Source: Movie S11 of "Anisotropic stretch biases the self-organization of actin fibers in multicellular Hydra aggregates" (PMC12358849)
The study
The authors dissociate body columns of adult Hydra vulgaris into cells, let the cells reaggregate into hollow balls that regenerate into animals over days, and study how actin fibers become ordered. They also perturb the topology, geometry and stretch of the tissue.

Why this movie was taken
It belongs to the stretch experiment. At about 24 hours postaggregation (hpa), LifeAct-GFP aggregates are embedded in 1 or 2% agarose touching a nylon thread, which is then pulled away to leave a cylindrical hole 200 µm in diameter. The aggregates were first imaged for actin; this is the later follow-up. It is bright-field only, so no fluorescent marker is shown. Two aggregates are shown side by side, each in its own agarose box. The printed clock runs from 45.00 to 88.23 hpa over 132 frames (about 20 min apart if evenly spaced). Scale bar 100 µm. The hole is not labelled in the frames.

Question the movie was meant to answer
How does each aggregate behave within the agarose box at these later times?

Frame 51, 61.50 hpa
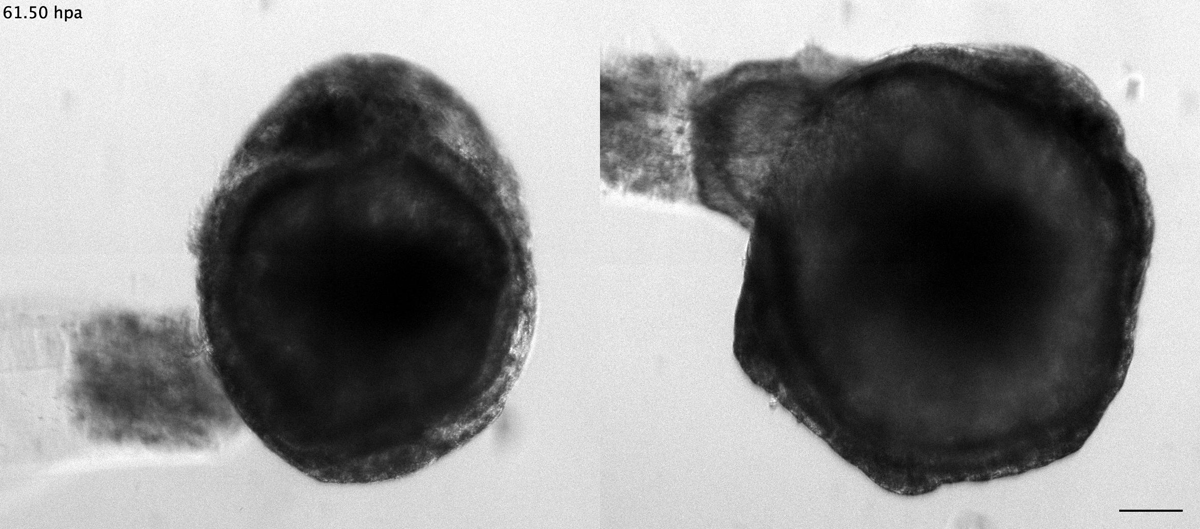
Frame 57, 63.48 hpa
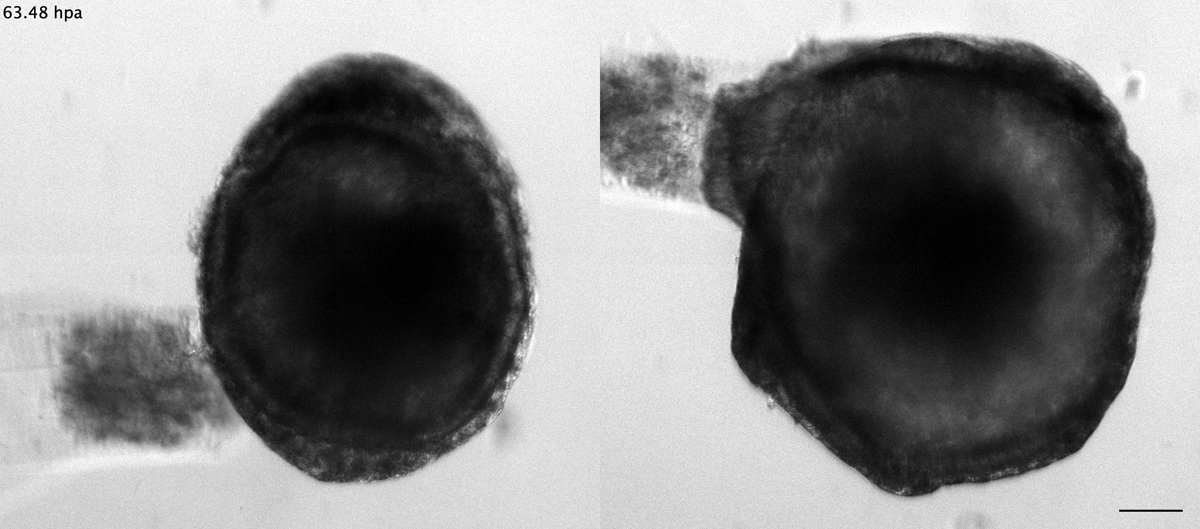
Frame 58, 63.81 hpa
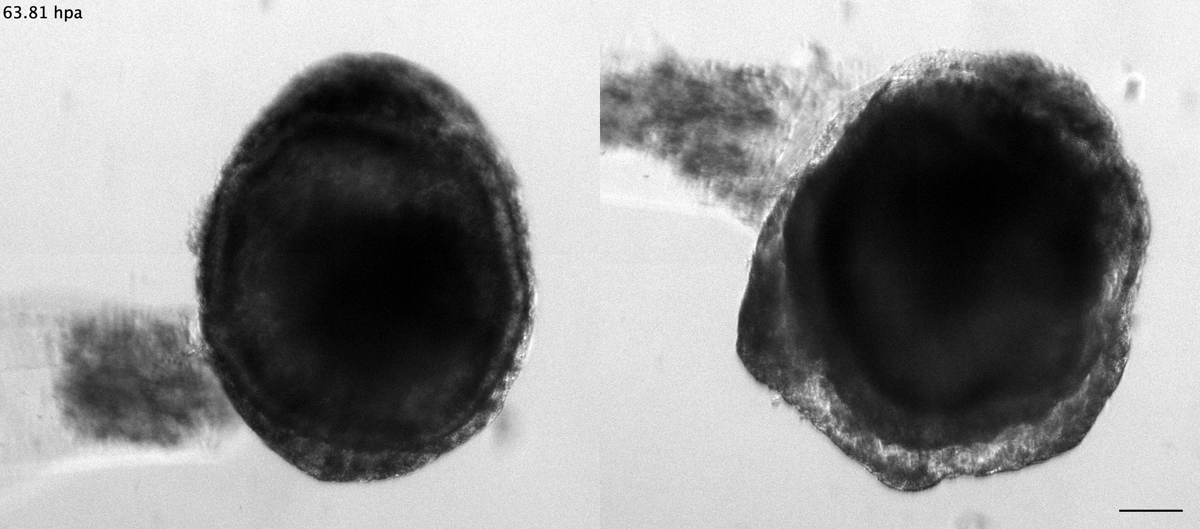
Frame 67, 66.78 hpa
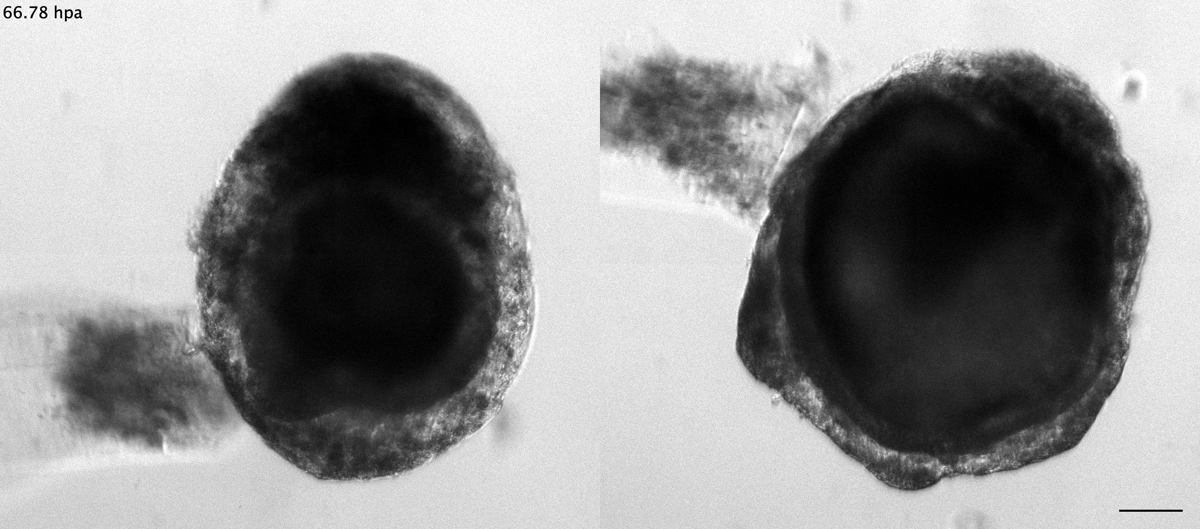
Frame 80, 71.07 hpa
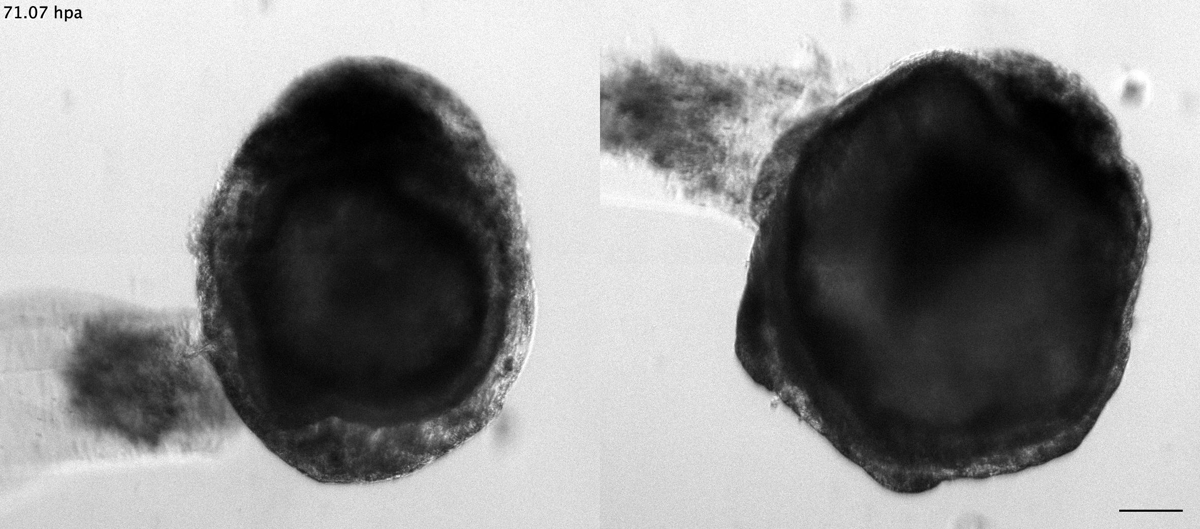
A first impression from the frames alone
One collapse clears the dense lumen mass and makes the outer cap opaque. Seen: between 66.45 and 66.78 hpa the dense core disappears, the cap darkens strongly, and the smaller shell passes more light even though a contracted wall should be thicker. Just before, a patch near that end turned pale. Inference: this fits transfer of dead cells out of the lumen through a local opening, in effect a purge. It is unusual because the other collapses leave the body darker. Pinching off of a piece of shell or a fold lying over the end is an alternative.

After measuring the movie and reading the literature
Hydra ball probably dumps its inner dark mass
In one of the three collapses seen in one boxed Hydra cell ball, a dark mass that had sat inside it for over 21 hours was lost for good and a dark grainy mass appeared just outside its far end, most likely because loose cell material was flushed out through an unseen tear, as some collapses visibly do in the paper's other movies.

What cannot be shown comes first. No opening is resolved, nothing marks dead cells, and the absorbance balance proposed as the test does not close: at 66->67 the body lost about 18,500 units and the cap gained about 7,100. That balance is a poor test, because absorbance also fell at the frame-51 collapse with the core retained, but it gives the transfer no support.

Hydra aggregates swell by osmosis, tear and collapse repeatedly, as the source paper says. In the smaller aggregate, one of three collapses, between 66.45 and 66.78 hpa, had a lasting effect. Background, lamp and sharpness were steady. The region beyond the far end went from 31 to 3 grey levels and stayed dark. The collapsed frame says little about the lumen: the core moved only from 5 to 9 grey levels, and a bare contracted wall looks as dark, as frame 99 shows. Frames of equal body width say much more. At about 294-308 px the core median was 3-4 before (frames 10, 51, 55) and 43-54 after (frames 92, 98, 132). The dark mass is therefore lost for good, and it had survived the collapse at frame 51.

The new cap is grainy, separated from the shell by a pale band, and pressed toward the end as the ball refills. A flush of loose cells through a tear explains both halves; I put it at 75%. In Movie S1 a jet of clumps leaves in the frame of the largest collapse, and in Movie S6 a bolus leaves between frames 93 and 95. But only 1 of the 8 largest S1 drops shows a clear jet, so expulsion accompanies some collapses, not all.

Other points narrow the first reading. Clearing continued for about ten hours. Debris was already in the cap, and body overlap adds to its darkness. The right aggregate gives one partial match in three collapses, where the darkened region may still be inside. Breakdown inside the lumen, or living tissue pinched off, is not excluded.

The source paper shows grainy material outside a boxed aggregate in SI Fig. S6A, without comment in the passages I read. A study of Hydra fragments already lists 'visible expulsion of tissue debris from the hole' as a sign of rupture. This is a known kind of event seen in a box; what remains is a mass that survived one collapse and was lost at the next, n = 1.

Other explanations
1) Living tissue pinched off or folded over the end (about 9%). For: opaque, persists 21 h. Against: granular, no layered outline, passively flattened by the body. Test needed and not possible here: sections or a live label.
2) Core mass broken up or digested within the lumen, while shrinkage uncovered or repacked old cap debris (about 11%). For: old debris present, the legend says the left aggregate moves in the agarose, clearing lasted hours, absorbance does not balance. Against: the cap gain is immediate and lies where the body had been pale.
3) Optics alone: wall thickness, focus, camera floor (about 5%). It does explain why the immediate 5->9 change is uninformative. Against: stable background and sharpness, matched-width contrast.
4) Pale patch as the pre-rupture site: cannot tell. A similar pale zone preceded the frame-51 collapse, which kept the core.

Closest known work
PMC11925399 (opened in passages), nearest: in regenerating Hydra tissue spheroids, 'visible expulsion of tissue debris from the hole' is one listed criterion for a rupture hole. Same: debris leaving through a rupture at volume loss. Differs: tissue fragments, fluorescent actin, no lumen clearing followed. Left as new: only that in one boxed aggregate a dense mass survived one collapse and was lost at a later one.
PMC8664257 (passages): inflation, rupture, deflation; no debris passage found.
PMC12286253 (passages): review of inflation-burst cycles, including aggregates; no debris passage found.
PMC12358849 (source, opened): rupture cycles; unremarked debris in Movies S1, S6 and SI Fig. S6A.

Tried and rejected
Absorbance budget core versus cap: does not close, cannot decide. Core brightness at frame 67 as proof of clearing: rejected, near the floor and not distinct from a bare contracted wall. Focus, drift, lamp jump, repeated frame: rejected as causes. Expulsion at every collapse: rejected; 1 of 8 largest S1 drops shows a clear new jet. S1 debris area as a statistic: limited, as old clouds drift and overlap the body. Right aggregate as a full repeat: only partial, because the dark region gained at frame 58 may still be inside or over the shell. Six searches found no measurement of debris clearing in Hydra aggregates.

